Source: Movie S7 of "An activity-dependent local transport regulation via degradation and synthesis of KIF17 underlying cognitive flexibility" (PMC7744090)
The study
The authors examine how neuronal activity affects the amount and transport of KIF17 in dendrites, using cultured neurons and mice.

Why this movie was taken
To follow mEos3.2-tagged KIF17 in dendrites of living cultured hippocampal neurons (17-19 days in vitro). All constructs carry the KIF17 3′UTR. mEos3.2 was first photoconverted from green to red with a 405-nm laser, so green signal recorded afterwards is meant to report protein made since then; the greyscale signal is presumably this green channel. Four panels, top to bottom: full-length KIF17(+) without stimulation; KIF17(+) with NMDA (20 µM); KIF17(ΔM), lacking the motor region, with NMDA; KIF17(ΔT), lacking the tail region, with NMDA. Red lines trace the dendrite outline; white arrows were added by the authors. Printed clock 00:00 to 02:14 (min:s), about 1.7 s per frame. Methods say imaging started 1-3 min after NMDA application, so 00:00 is not the moment of application. Scale bar probably 5 µm (from the matching figure).

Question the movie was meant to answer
Does tagged KIF17 signal appear or move in the dendrite, and does this differ with NMDA or between constructs?

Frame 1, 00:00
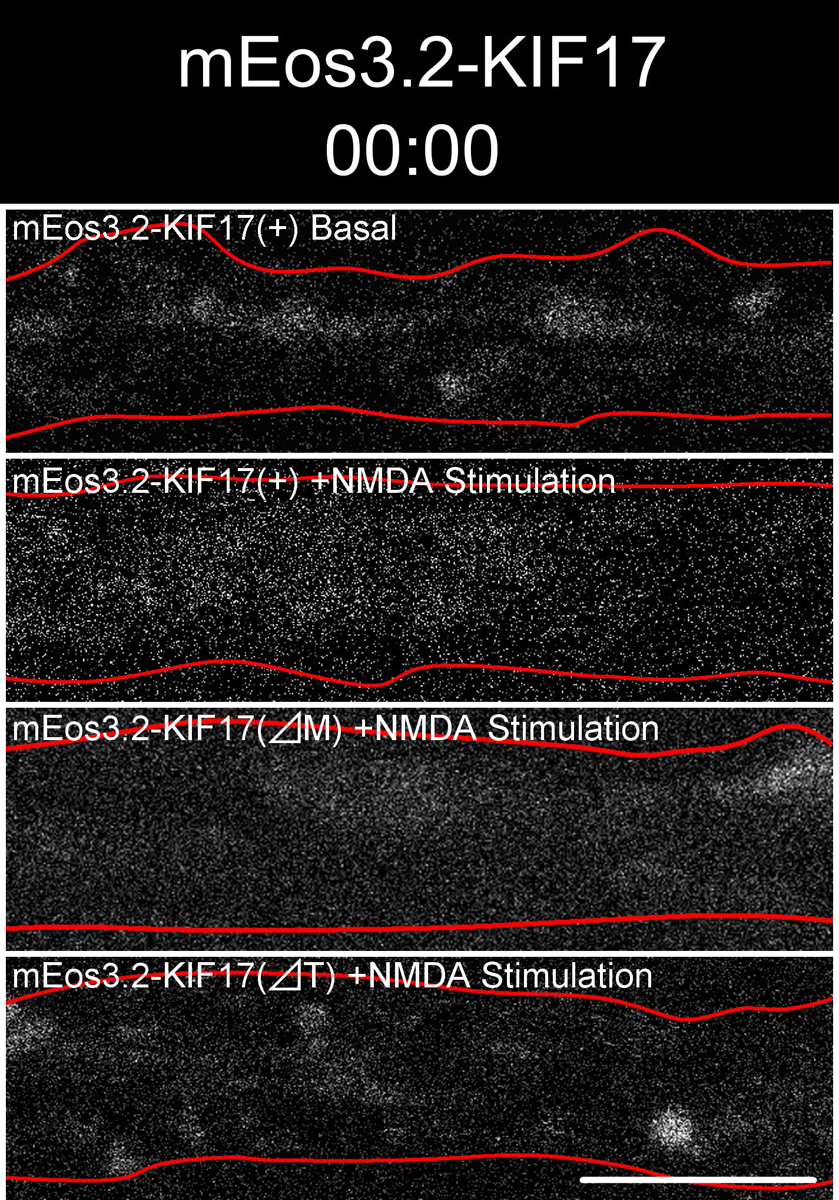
These are dendrites of hippocampal neurons, where KIF17, a kinesin-2 motor, is known from other work to walk along microtubules carrying vesicles that contain the NMDA-receptor subunit GluN2B. Its motor domain uses ATP to step; its tail binds cargo through adaptors and, in other studies, helps hold the idle motor folded and inactive. NMDA opens receptors that admit calcium, which could alter cargo release, KIF17 breakdown and local translation. The shared 3′UTR may let the mRNA reach dendrites and be translated there. Removing motor or tail therefore tests whether new KIF17 signal needs walking or tail interactions to gather and move.

Already, the unstimulated dendrite holds KIF17 in several clusters, mostly along the mid-shaft, consistent with protein gathered on vesicles or at sites of synthesis. Full-length KIF17 under NMDA is sparse and diffuse, without a clear cluster; calcium-driven loss or dispersal could explain this, but so could low expression or different display scaling. KIF17(ΔM) is a haze with one elongated accumulation near the dendrite's edge, while KIF17(ΔT) forms a compact cluster and fainter ones, so neither domain is strictly required for local enrichment. Signal present at the start may include unconverted older protein, and one frame cannot show transport.

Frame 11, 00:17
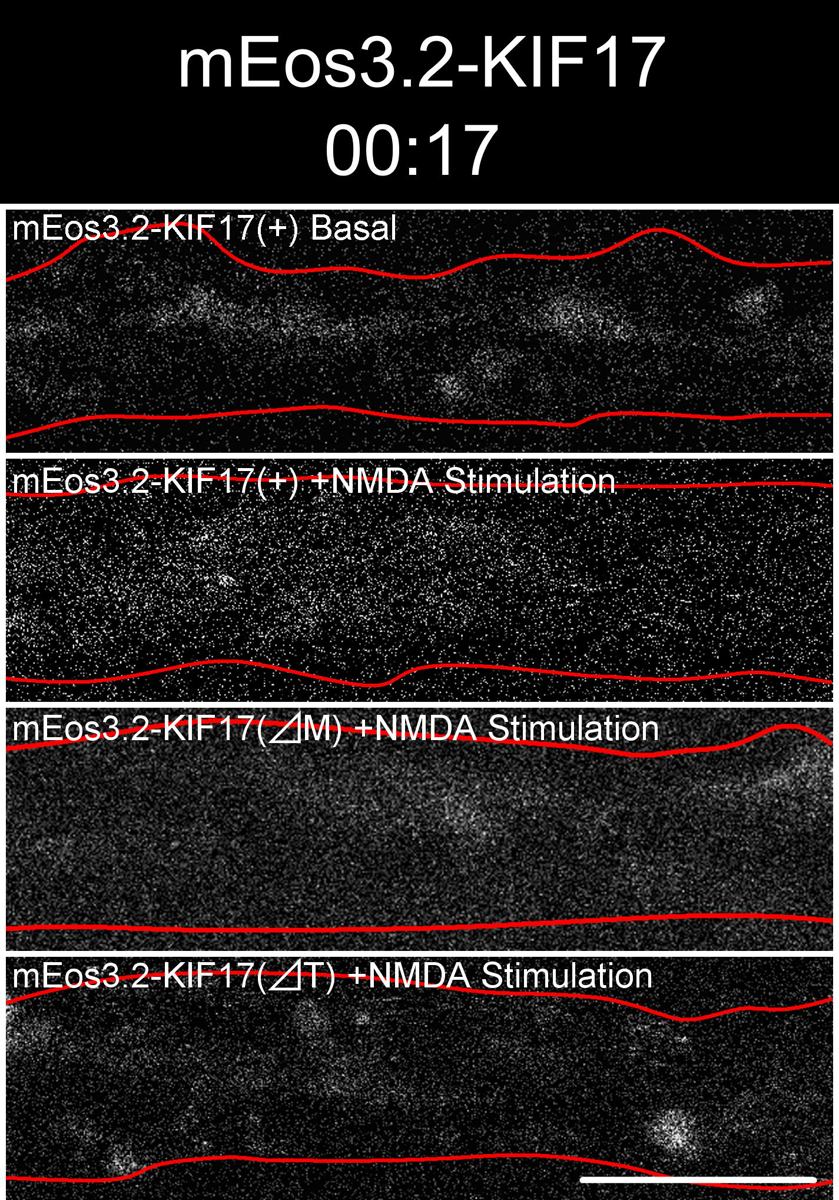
Most KIF17 in these dendrites stays anchored over 17 seconds. In other work a tail-less, constitutively active KIF17 runs at about 1.3 µm/s in COS cells (PMC2749942), so even a much slower motor could cross much of the field in this time, yet the unstimulated clusters keep their places and the main KIF17(ΔT) cluster does not move. They are probably tethered or paused.

Under NMDA, full-length KIF17 gains one tiny punctum at about 00:13, in the same spot at 00:17, while the rest stays mostly diffuse. KIF17(ΔM) condenses at one edge of its mid-dendrite haze into a compact patch from about 00:09, as its accumulation near the dendrite's edge weakens. Without a motor it could gather by tail binding to cargo or by pairing with endogenous KIF17, though focus drift could mimic this. KIF17(ΔT) shows two short-lived spots: one near the dendrite's lower edge, bright from 00:07 to 00:14 and then lost, and one beside its upper cluster from 00:15. Brief binding or passage through focus would explain both.

The mEos3.2 fluorophore matures far too slowly to report translation at that instant; in bacteria it takes many hours (PMC12267110). These spots more likely reflect gathering of already fluorescent protein.

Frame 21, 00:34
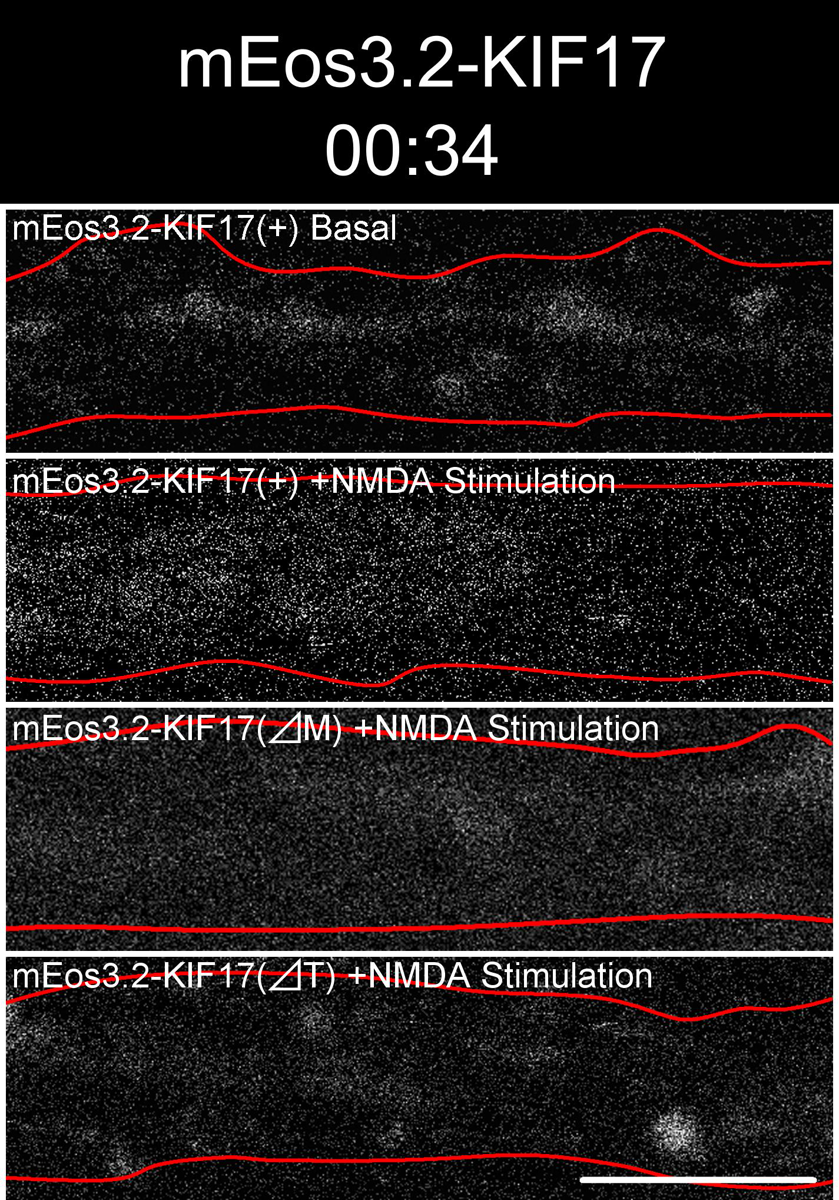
KIF17 stays mostly tethered or paused in these dendrites, with no directed run visible over another 17 seconds. In the unstimulated dendrite the same clusters hold their places. The smear along the mid-shaft separates for a time into two neighbouring clumps, probably vesicles or protein assemblies jostling locally, since walking would have carried them away.

Under NMDA, full-length KIF17 loses its tiny punctum by 00:20 and returns to a diffuse field, so that spot was brief binding or noise and not the start of a lasting cluster. KIF17(ΔM) dims in both its mid-dendrite patch and its edge accumulation, most clearly after 00:25. This weakens my earlier idea of stable gathering by tail binding; dispersal, bleaching or focus drift could explain it.

KIF17(ΔT) keeps its main cluster bright and fixed, so the tail is not needed to hold it there. A small neighbour of its upper cluster disappears by 00:25, and a faint spot is present near the lower edge by 00:34, but no path links them.

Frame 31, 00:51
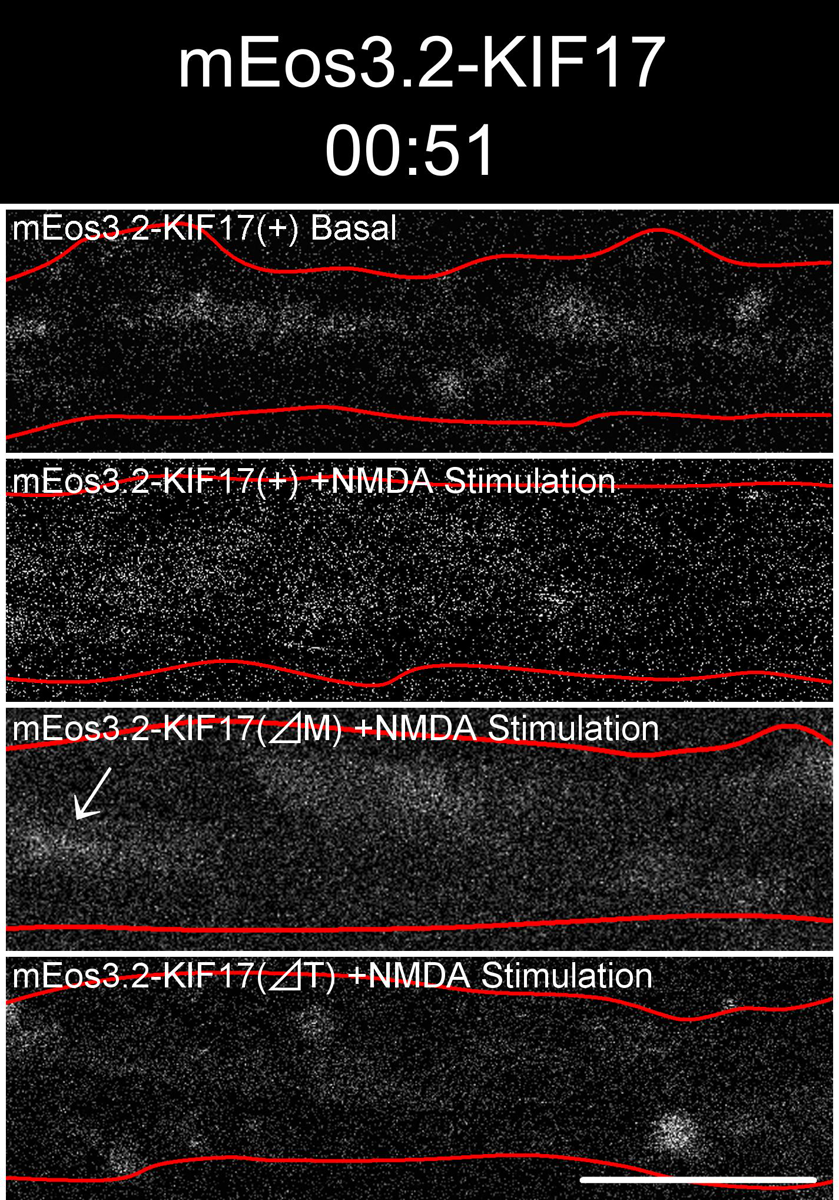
The motorless KIF17(ΔM) gathers again under NMDA, but not where it did before. A broad mid-dendrite haze, present at the start, brightens from about 00:37 and peaks at 00:45-00:50, while the compact patch of 00:11 beside it keeps fading. A separate streak along the shaft strengthens from about 00:37, is marked by the authors' arrow from 00:45, and is still rising. No track joins these places, so KIF17(ΔM) probably fills or binds existing structures, perhaps by tail binding to membranes or partnering with endogenous KIF17. Because haze and streak begin to rise together while other sites fade, a slow focus shift is a serious alternative. A rise within seconds is too quick for newly made mEos3.2 to mature, so it does not time translation.

Full-length KIF17 under NMDA remains mostly diffuse. It gives flashes lasting a frame or so near the lower edge, the strongest at 00:49, and a faint diffuse brightening appears in the upper shaft from about 00:48; neither yet makes a track. The unstimulated clusters stay in place. KIF17(ΔT) keeps its main cluster fixed, while the small spot beside its upper cluster returns at 00:37-00:39 in the same place as at 00:15-00:20, consistent with repeated brief binding at one site. Another spot sits at the dendrite's upper edge from about 00:42 and stays.

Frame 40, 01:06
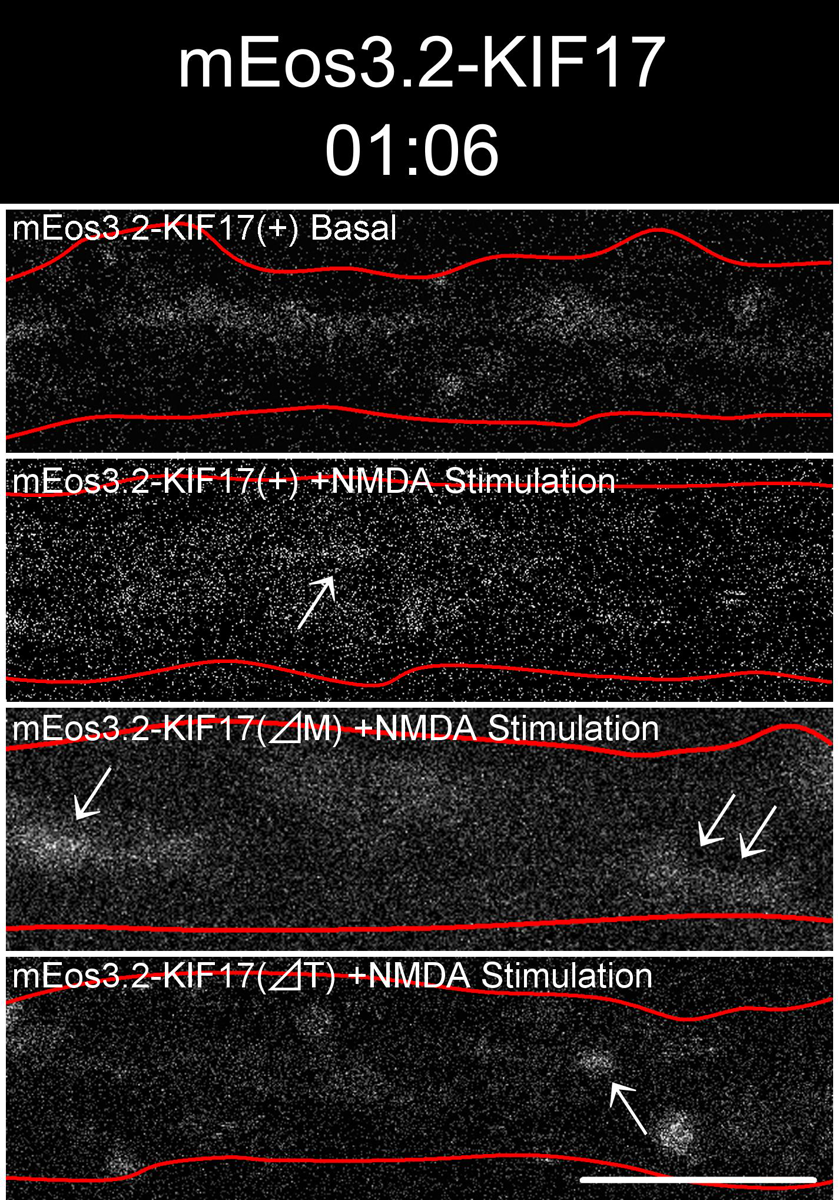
Full-length KIF17 under NMDA may now be making the first directed move of the movie. A loose gathering, visible by 00:54 and marked by the authors from 00:56, shifts along the shaft and tightens into a streak by 01:04, then holds its place to 01:06. Its centre covers about 2 µm in 7 s, roughly 0.3 µm/s if the bar is 5 µm, well below the speed reported for a single active KIF17 motor. Motors walking along a microtubule bundle with load or pauses would explain this, though one patch dispersing as another forms could look alike in such weak signal. A second spot nearby appears in place within a few seconds by 00:57 and stays put, so the whole dendrite is not drifting.

KIF17(ΔM) strengthens and lengthens its shaft streak in place while its mid-dendrite haze weakens; the newly marked far patches were already faintly present. KIF17(ΔT) gains a small spot by 01:03, about 2 µm from its fixed main cluster, which shifts slightly by 01:06, too little yet to establish walking. No path from the main cluster to this spot is visible. Unstimulated clusters remain anchored.

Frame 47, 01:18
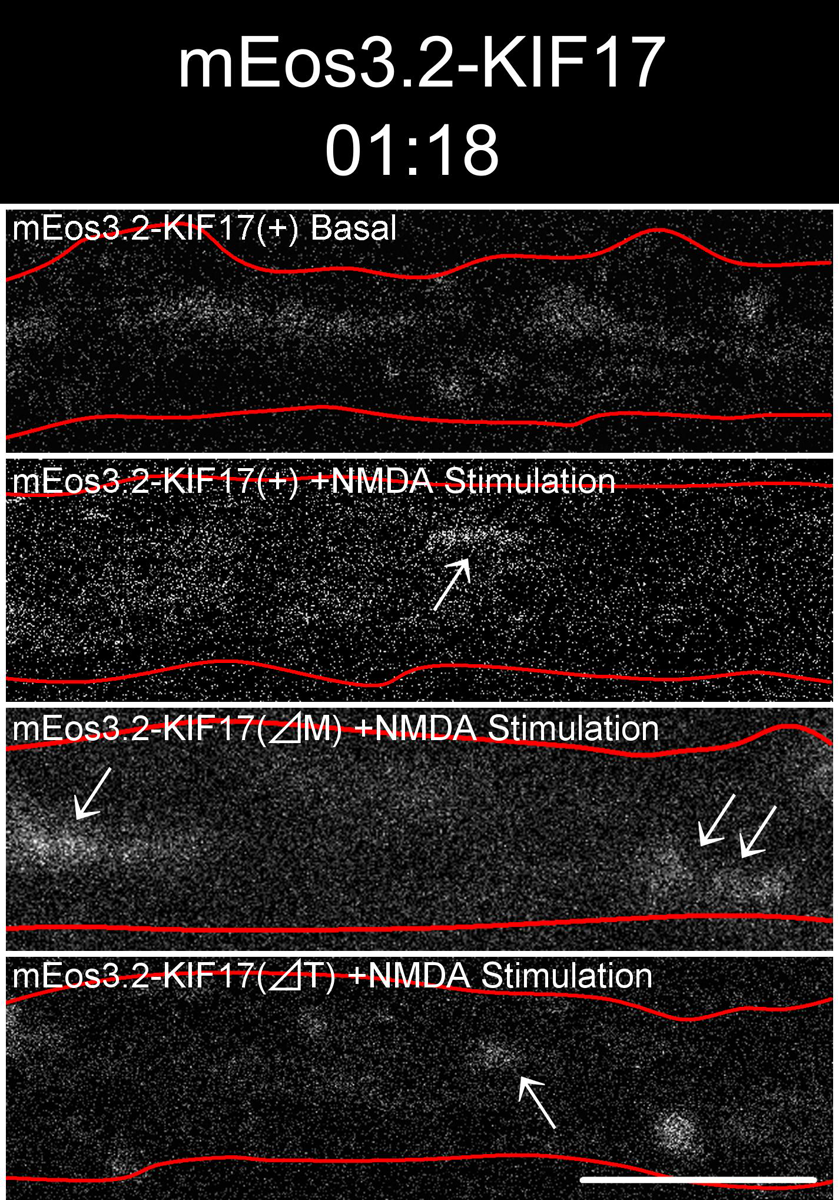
Full-length KIF17 under NMDA now makes a more convincing directed run. Its weak streak stays almost still, or slips slightly back, until about 01:10, then advances about 3 µm along the shaft and slightly toward the dendrite's upper edge, at nearly 0.5 µm/s until 01:16 if the bar is 5 µm, and slows by 01:18. Pause-and-run motion fits motors, perhaps several on one elongated carrier, stepping along microtubules, and weakens my alternative of one patch dispersing while another forms. The stationary spot nearby fades in place over the same seconds and is hardly detectable by about 01:16; dispersal, breakdown, bleaching or loss of focus could remove it.

KIF17(ΔT) also travels: its small spot moves about 2 µm, dimming on the way and moving fastest at the end. The motor is retained, so tail-dependent cargo binding may be dispensable for movement; pairing with endogenous KIF17 or riding another motor's vesicle remains possible.

KIF17(ΔM) resolves into two far patches and keeps its shaft streak while the mid-dendrite haze fades, all without travel. That fits a need for the motor, though unstimulated full-length clusters also stay put.

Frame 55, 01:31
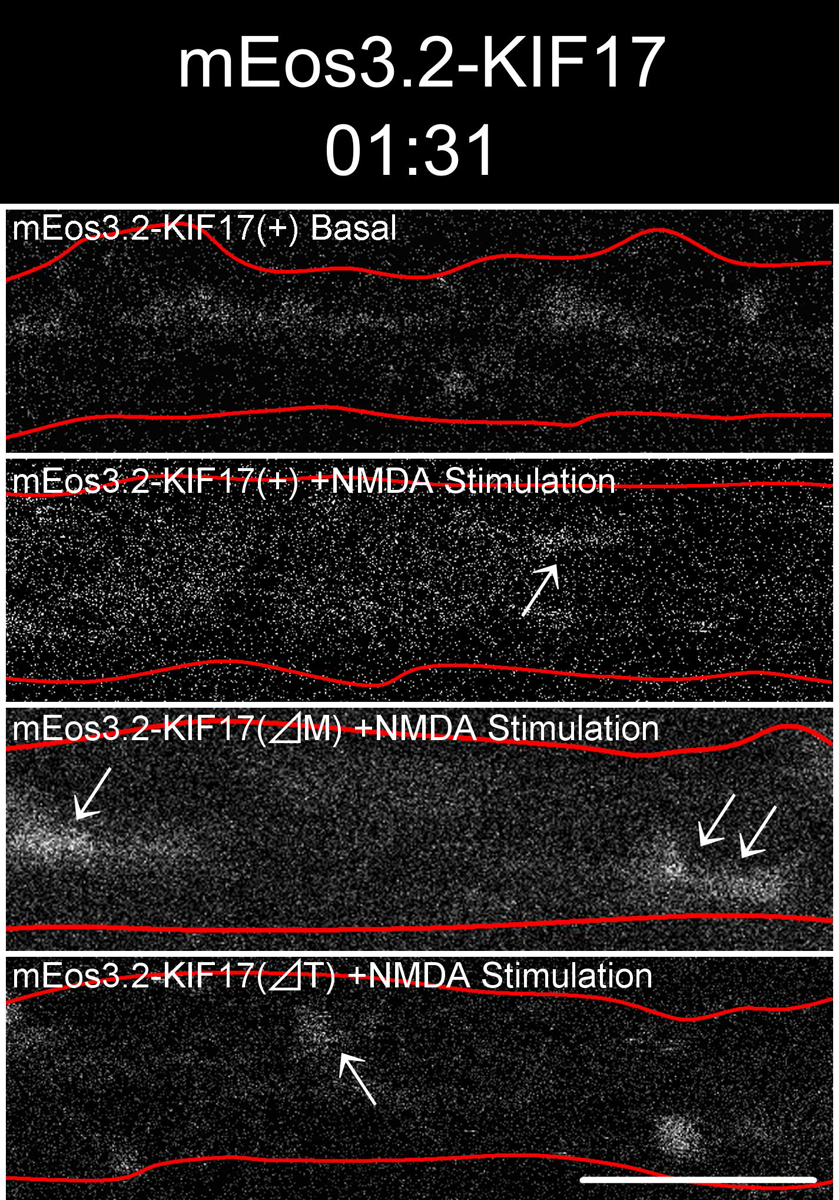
Tail-less KIF17(ΔT) keeps travelling, fast and then slowly. Its small spot moves at about 0.4 µm/s until 01:23, then drops to under 0.2 µm/s and keeps creeping the same way, meeting by about 01:30 the cluster that has sat near the dendrite's upper edge. The total is roughly 3.5 µm if the bar is 5 µm. A sustained one-way path fits stepping on microtubules, and the slowing could come from fewer engaged motors, opposing motors or crowding near the cluster. Whether the spot docks there or only passes beside it cannot yet be told.

Full-length KIF17 under NMDA also continues in its original direction, about 2 µm. It advances at nearly 0.3 µm/s until 01:23 and then creeps at about 0.1 µm/s to 01:31. Obstacles, opposing motors or partial detachment would slow it this way.

KIF17(ΔM) only builds up: its shaft streak stays put, and its two far patches brighten steadily and join in place without travelling. That strengthens the case that the motor domain supports movement but not accumulation, although the steady rise could also come from focus. Unstimulated clusters remain anchored.

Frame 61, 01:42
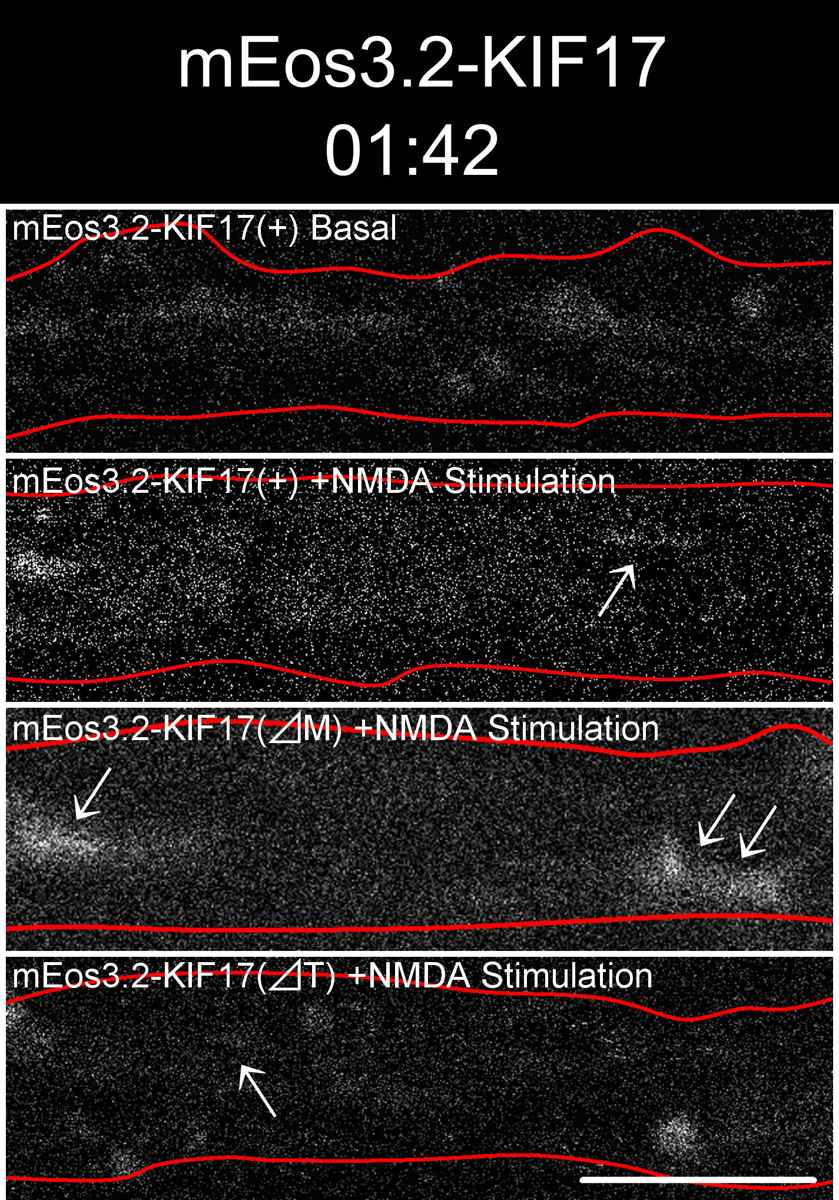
Tail-less KIF17(ΔT) passes the upper-edge cluster and does not stay there. A faint spot emerges on the far side by 01:35, lingers to about 01:39, then moves on, ending about 2 µm from its 01:31 position if the bar is 5 µm, while the cluster stays behind. The meeting was probably overlap or a brief slowing on the same track. The spot is now so dim that its path is less certain.

Full-length KIF17 under NMDA continues in its original direction, advancing about 1.7 µm in 11 s, and speeds up again from its creep to about 0.2 µm/s by 01:42, as if more motors engage or an obstacle is cleared. A second, brighter accumulation appears at the opposite end of this dendrite from about 01:37 and extends inward by 01:42. It probably arrives from the neighbouring stretch by transport, though a focus change could also reveal it; seconds is too fast for new protein to mature.

KIF17(ΔM) keeps its accumulations in place, as do the unstimulated clusters. One of these now shows its small neighbour more clearly, mainly because the larger cluster has dimmed while the neighbour has not.

